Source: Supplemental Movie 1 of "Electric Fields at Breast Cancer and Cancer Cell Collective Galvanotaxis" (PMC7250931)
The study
The authors measure electric currents and potentials at mouse mammary tumours grown from the 4T1 cell line, and test in culture how 4T1 cells, and sublines taken from metastases, move in an applied direct-current electric field (EF) of physiological strength.

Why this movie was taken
It compares parental 4T1 cells plated at two densities, with and without an EF. Phase contrast, 10x objective, no fluorescent marker shown. Four panels: left column, no EF; right column, 100 mV/mm, with a red arrow from + (anode, left) to - (cathode, right). The rows are not labelled; from their appearance and the methods, the top row is the low-density culture (about 150 cells per square mm) and the bottom row the confluent monolayer (about 3,000 cells per square mm). Cells were plated overnight in galvanotaxis chambers before filming. One image every 5 min for 3 h; the printed clock runs from 00:00 to 03:00 (h:min). No scale bar is visible.

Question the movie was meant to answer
Does the applied field change the direction or speed of cell movement, and does this depend on cell density?

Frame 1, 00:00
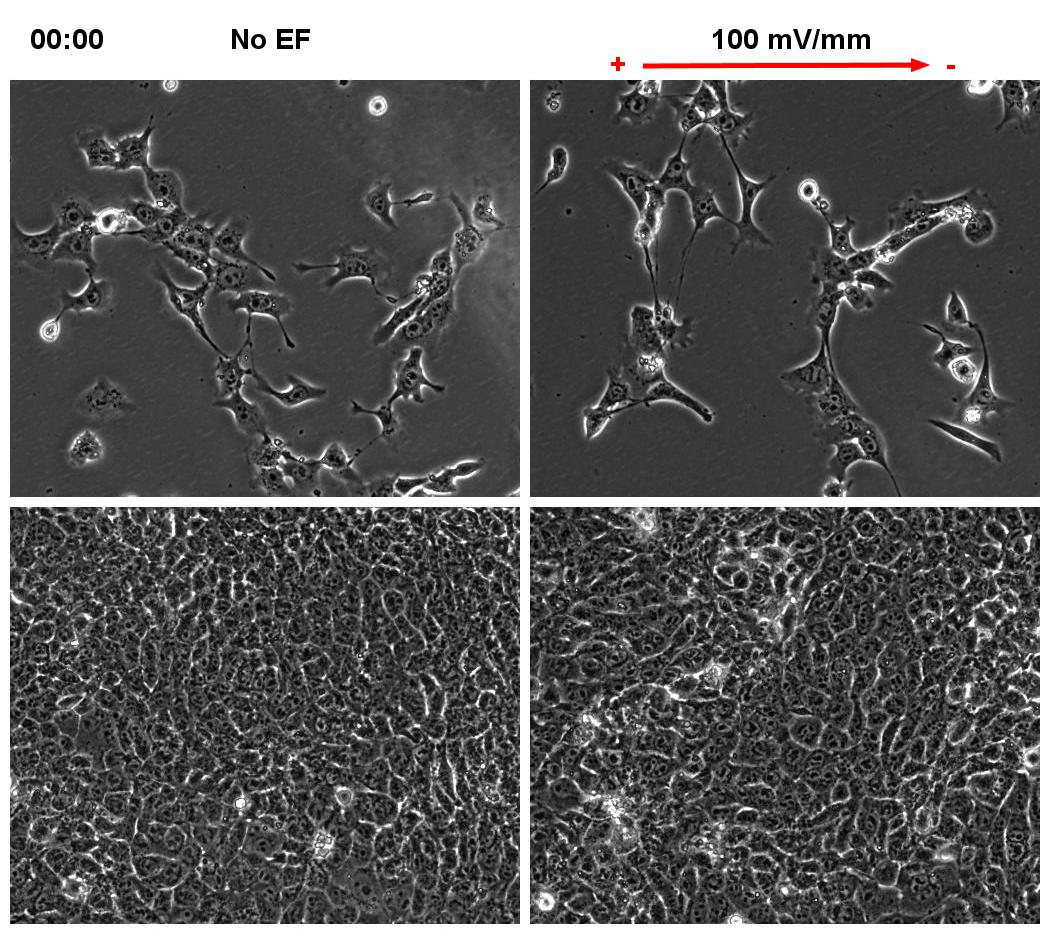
4T1 mammary carcinoma cells crawl by pushing out actin-driven lamellipodia, gripping the substrate through integrins and pulling the rear forward with actomyosin; where cells touch, adhesions couple their movements (4T1 cells are known to keep E-cadherin despite being highly metastatic). A steady field can bias this machinery. In other cell types it is thought to redistribute charged membrane proteins and polarise signalling such as PI3K, setting a front toward either the cathode or the anode, depending on the cell. At 100 mV/mm, a cell about 20 µm long has only around 2 mV across it, so any response must come from amplifying a small asymmetry. The experiment asks whether 4T1 cells read this cue, and whether neighbours help or hinder them.

At the start, the sparse cells are well spread and attached, many joined in chains by long, thin processes that look stretched between cells, with a few solitary. Their protrusions point in many directions in both dishes, so no common polarity is evident. The confluent cells are packed edge to edge, with almost no free substrate, so any movement would require sliding past or along with neighbours. Scattered rounded, refractile cells are probably dividing, loosely attached or dying. One frame cannot show motility; this is the baseline.

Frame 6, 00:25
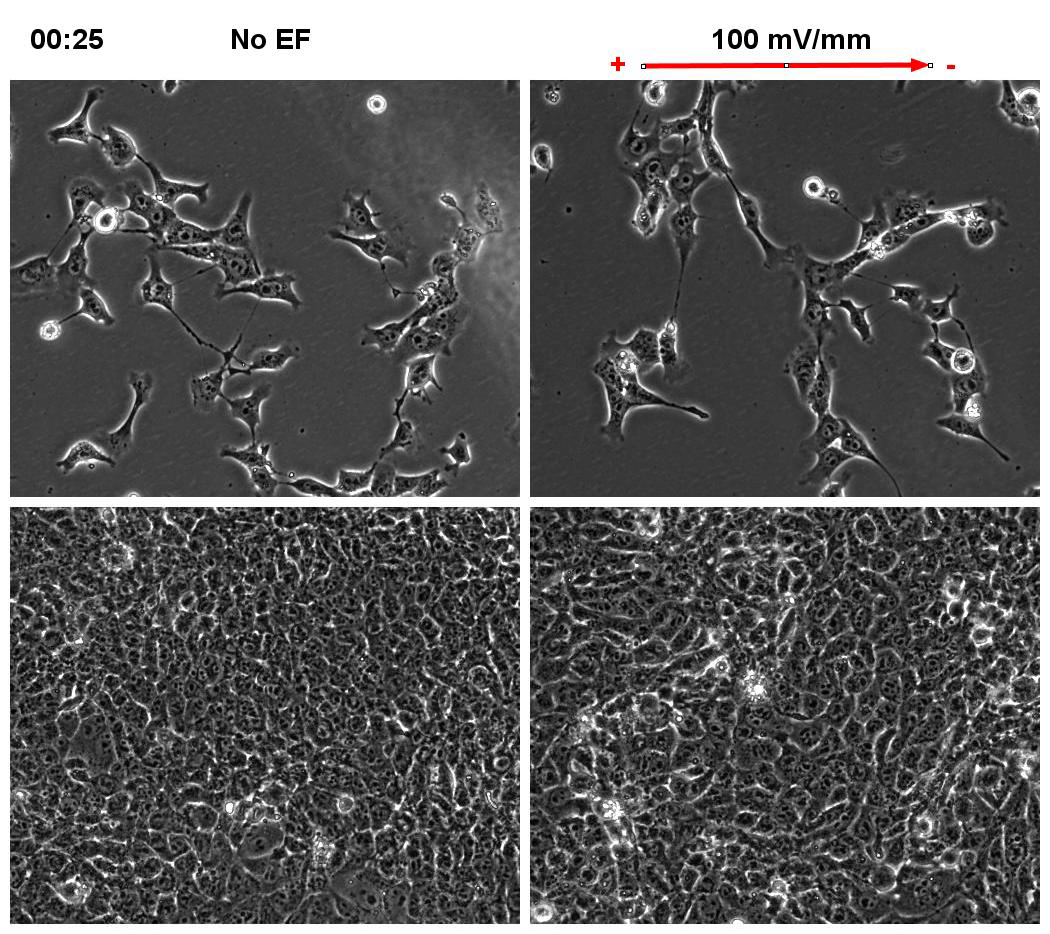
Sparse 4T1 cells prove strongly motile even without a field. In the control, one cell crawls over to join a neighbour, two solitary cells change from broadly spread to elongated, and chains bend and rejoin in various directions. Any effect of the field must therefore show as a bias on this activity.

With the field on, several moves point cathodally: an elongated cell extends diagonally until its front reaches the central chain, small cells leave that chain on its cathodal side, one linking to the next group, and a chain cell withdraws its anode-facing protrusion. Others go the opposite way, such as a solitary cell that rounds and shifts toward the anode, and the sparse cells as a whole show no cathodal lean. Contact-seeking between neighbours could explain the individual moves. The long processes bear tension, probably actomyosin-driven: paired threads between clusters reduce to one.

The field-exposed monolayer starts to creep toward the anode. After the first 10 minutes most of its cells move that way together, but by only about a tenth of a cell width so far, while the control sheet only jostles without a shared direction along this axis. The response is small enough to need confirmation over a longer time, but crowding does not abolish it.

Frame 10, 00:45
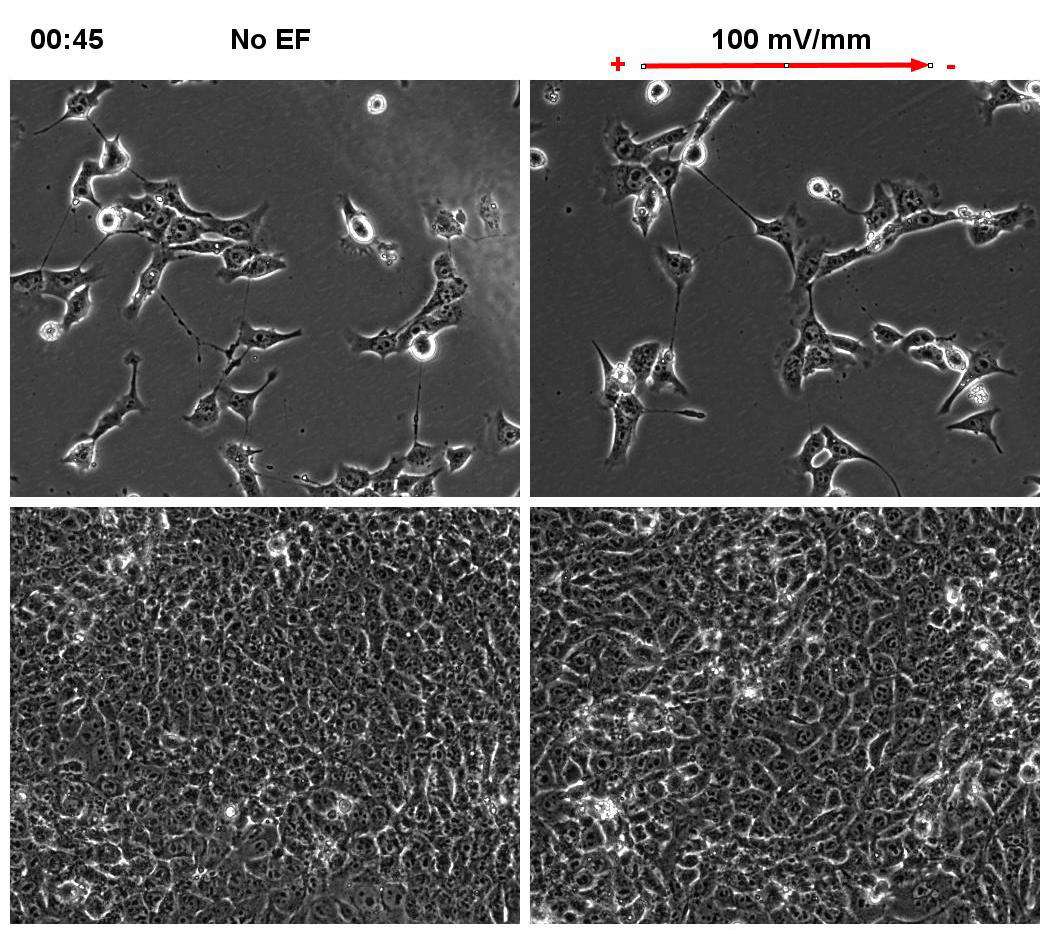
The sparse cells now show the full crawling cycle. In the field, the elongated bridging cell hauls its body diagonally, with a cathodal component, draws its front into a broad lamella and leaves its rear as a long, taut thread to the upper cluster. The cathodal end of the branched chain also extends. But other cells disagree: one moves mostly across the field axis along its tether, and the anode-side group keeps its cathode-pointing process without clearly advancing while pushing out a new spike elsewhere. Taken together, the sparse cells do not lean toward the cathode.

Tension reshapes both networks. In the field the central chain parts from the group below and bunches up. In the control, two solitary cells meet and join.

Control cells in two groups round up within 5–15 minutes, one still tethered by a thread; a cell in the field's upper cluster does too. This fits mitotic entry, but no division is visible yet, and detachment is possible.

The field monolayer now drifts steadily toward the anode, its pace having built up over the first 30–40 minutes to nearly half a cell width per hour. Cells keep their neighbours and have moved about a quarter of a cell width in all. The control sheet shows no such drift, so packed cells appear to respond where sparse cells do not.

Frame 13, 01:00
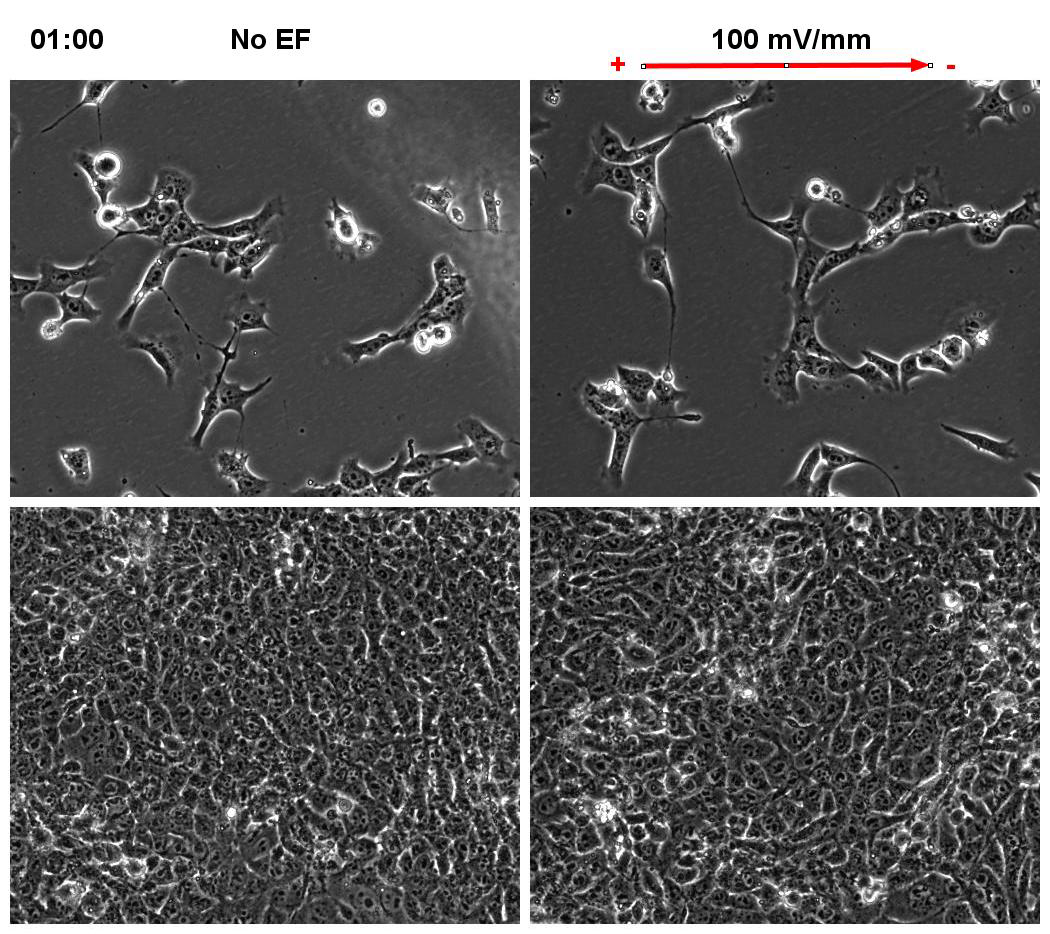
Cell division now adds to the motility. In the control, the rounded cell in the cathode-side group becomes two touching refractile bodies between 00:55 and 01:00, supporting mitosis as the reason it rounded. Its long tether lets go and recoils toward the lower group before the cell splits. Another control cell rounds within 5 minutes. The rounded cell in the field shifts cathodally, then becomes lumpy, which could be division or blebbing.

Contacts remain reversible: the control pair that met by 00:45 separates, and one partner spreads toward the central network. In the field, the two central groups rejoin and the lower one links to the small cells beside it. A solitary cell becomes a spindle with its broader end toward the cathode, but the small tethered cell shifts slightly anodally, and the anode-side group's new spike is withdrawn. Sparse headings thus stay mixed, and cell–cell pulling probably sets many of them.

The field monolayer keeps drifting toward the anode. Nearly all its cells share this motion, and they have gone about 0.4 of a cell width since the start; the control sheet holds its place along this axis. Cells shift as neighbours rather than passing one another, which points to collective migration.

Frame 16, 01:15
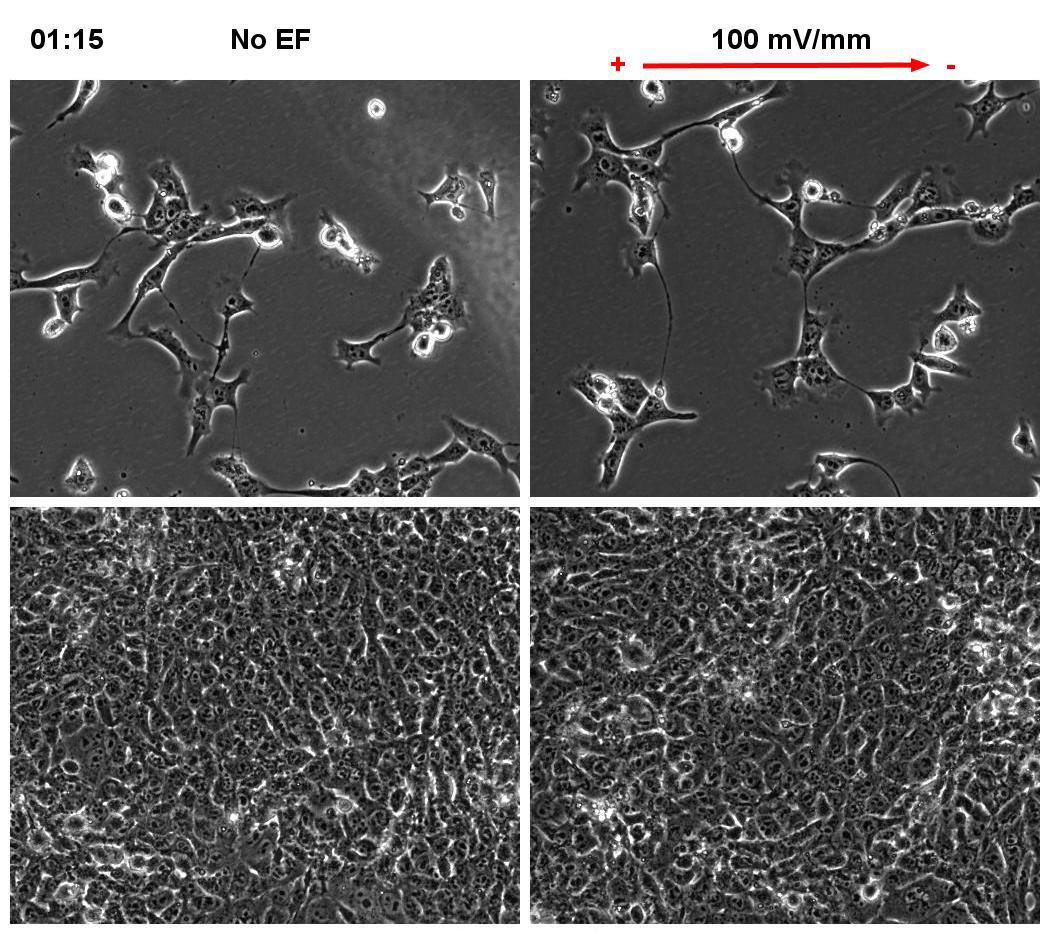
The clearest cathodal step so far comes from a cell free of neighbours. The solitary spindle in the field keeps its trailing process until 01:05, pulls it in by 01:10 and carries its compact body toward the cathode, roughly half its former length by 01:15. This fits actomyosin releasing and retracting the anode-facing rear, though it is one cell and control cells also move spontaneously.

Attached cells respond less consistently. The cathode-side chain's end cell extends cathodally, then turns across the field; the tethered anode-side cell moves toward the upper cluster, lengthening its thread. The bridge between the central groups thins to a strand, so contact tension probably still competes with any field cue.

In the field, the lumpy rounded cell throws out a large bleb at 01:05, takes it back and stays lobed, so a violent division remains possible. In the control, a rounded cell beside the central chain cleaves into two bodies by 01:10–01:15, and one in the upper cluster becomes two-lobed. A chain cell rounds up while still tethered. The earlier refractile pair remains together without respreading.

The field monolayer, by contrast, moves as one: essentially every part of it drifts anodally, now half a cell width from its start, while the control sheet reshapes locally.

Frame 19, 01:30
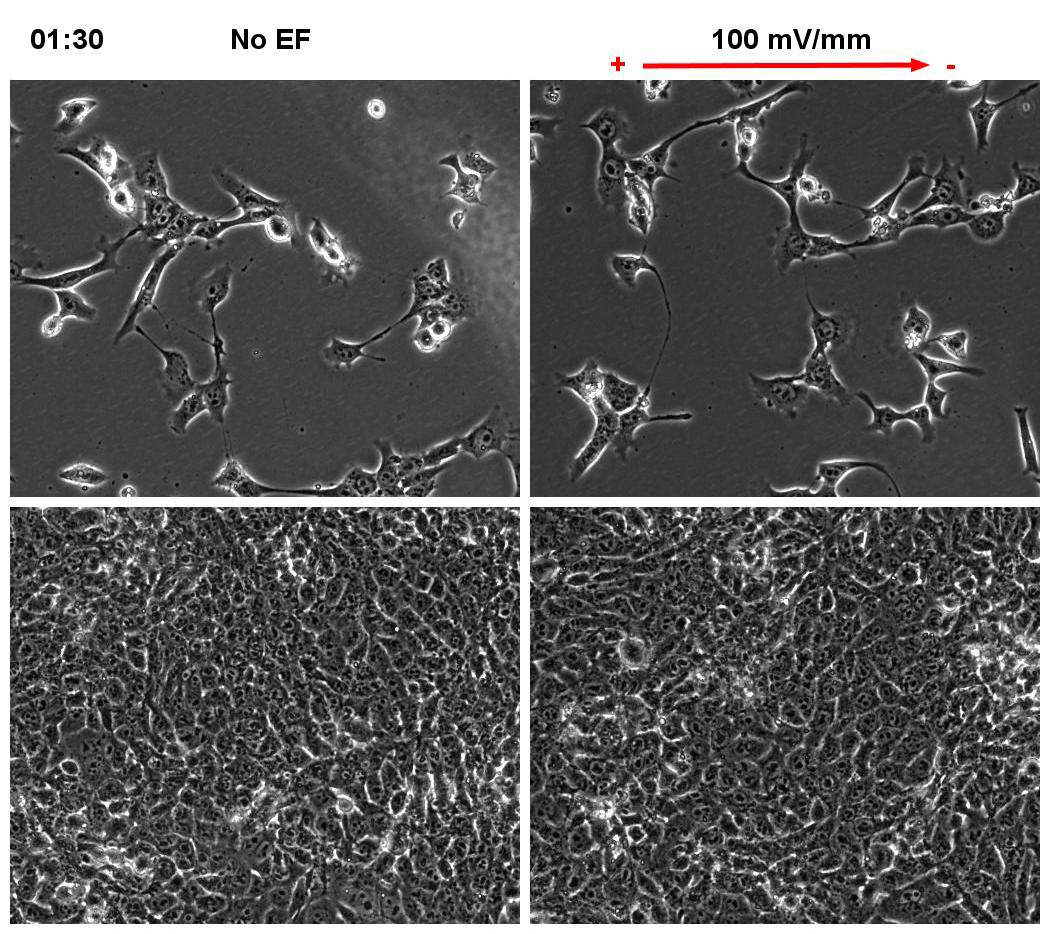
Contact and tension still outweigh any steady steering of the sparse cells, and this interval weakens the earlier hint of cathodal bias. The solitary field cell that stepped cathodally now stretches into a narrow spindle across the field and gains little further ground. The cathode-side chain's end cell shortens and retreats toward the anode, leaving its neighbour behind, while the tethered anode-side cell spreads a front toward the anode. The upper rounded cell resolves by 01:25–01:30 into two adjoining bodies strung along its tether, so it has probably divided; traction on that line could explain their slight cathodal shift.

Junctions keep failing under pull: the strand between the central groups narrows to at most a faint thread, and the lower group appears to lose its link to the small cells. In the control, a tether snaps by 01:20, leaving fragments, and its freed cell elongates and moves away from its lower neighbours. Another solitary control cell becomes a spindle along what would be the field axis, so alignment alone is not evidence of steering.

The field monolayer continues anodally at the same pace, about 0.6 of a cell width so far. The control sheet does not, so the same field that fails to align sparse cells moves the packed ones.

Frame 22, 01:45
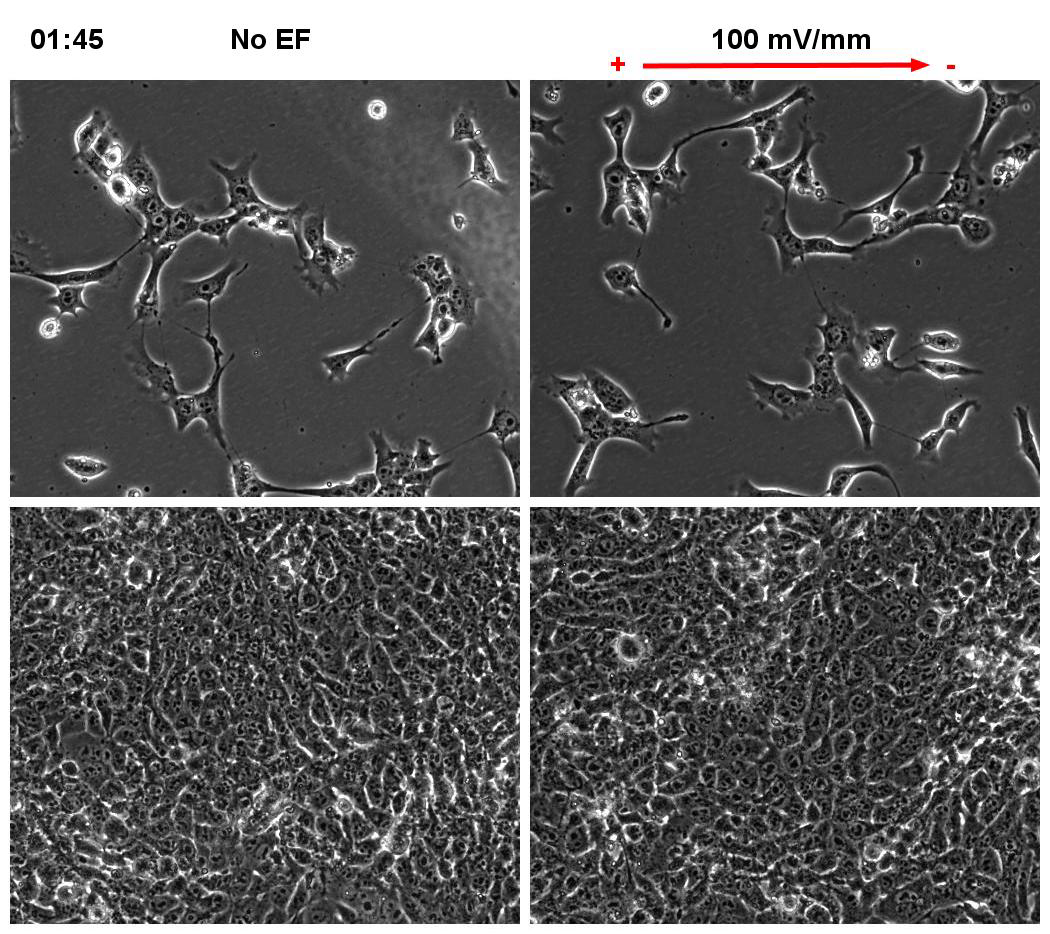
Releasing a tether gives a natural test of whether pulling hides steering in sparse cells, and it does not reveal steering. The anode-side field cell's long thread lets go of the lower group between 01:35 and 01:40, then shortens to a knob-tipped stub. This is probably elastic recoil plus actomyosin contraction, yet the cell body stays nearly in place, compact, without stepping toward the cathode.

Nearby contacts are rebuilt in mixed directions. The small-cell chain breaks up: its anode-most cell narrows to a spindle touching the central group, restoring that link, and pulls out a thread to a departing pair. A bleb-bearing cell moves anodally toward the same group. Another cell aligns with the field without clear advance.

In the control, the rounded cell at the end of the central chain splits into two bodies by 01:35, and both flatten by 01:40. The refractile pair in the cathode-side group elongates and respreads, and the pair beside the central chain flattens and joins it, so these too behave as daughter cells. Unstimulated cells are equally active.

The field monolayer keeps its anodal drift, now about three quarters of a cell width, with neighbours staying together; the control sheet stays put along this axis.

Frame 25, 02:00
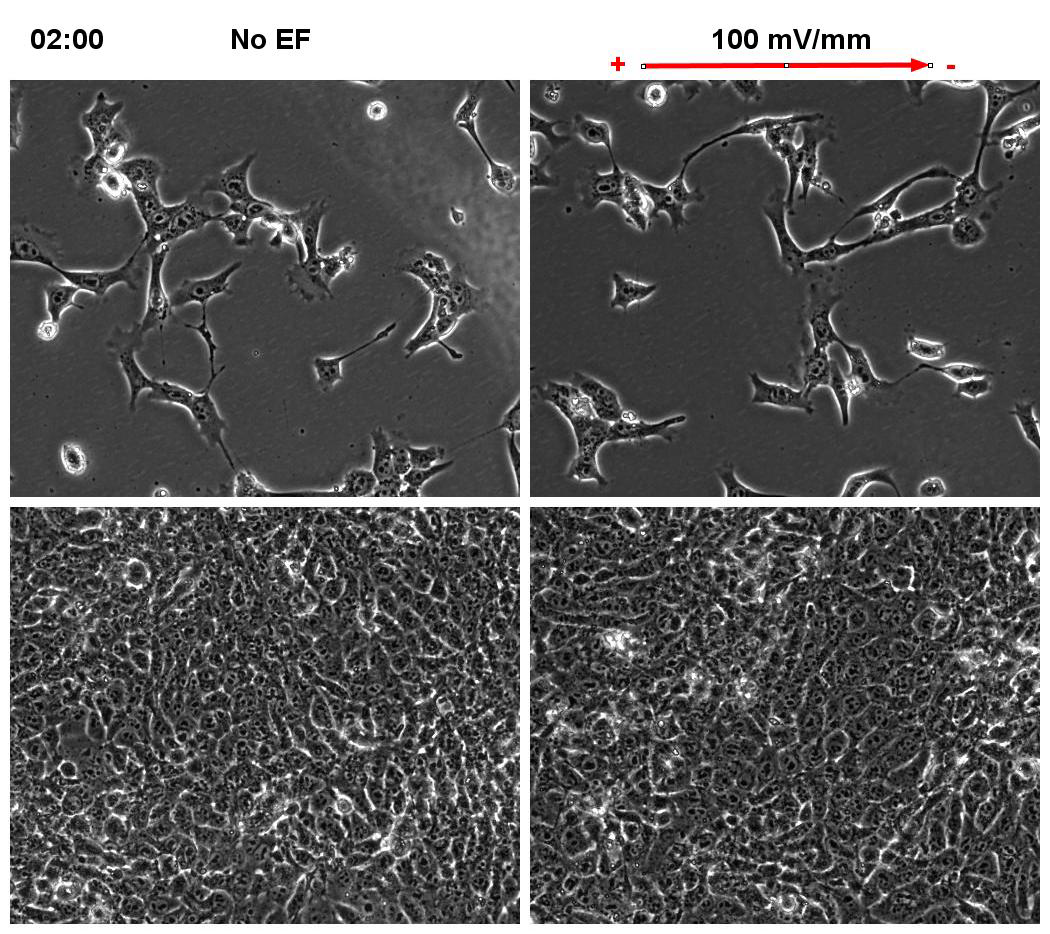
The sparse cells remain vigorously motile but still show no shared heading, and this interval further weakens the case for cathodal steering. In the field, the small pair on the cathode side separates. Both cells let go of their threads and become compact by 01:55, moving in opposite directions across the field axis, and one then spreads against the neighbouring spindle. Mutual repulsion followed by new adhesion could explain this.

The anode-side cell retracts its stub by 01:55 and loses its upper tether by 02:00. Now free, it spreads into a triangle with a point toward the cathode but shifts only slightly. The bleb-bearing cell joins the central group anodally, and an upper-cluster cell pulls anodally on a thread. A cathode-pointing process does reach the upper chain, but along an existing thread.

A control cell also drops its long tether, shortens the tail and crawls away, so release and retraction need no field.

The field monolayer has now drifted nearly a whole cell width toward the anode, without slowing, while the control sheet stays put along this axis. Within it, a cell rounded since about 01:25 distorts and breaks into refractile lobes by 02:00; division or death would both fit.

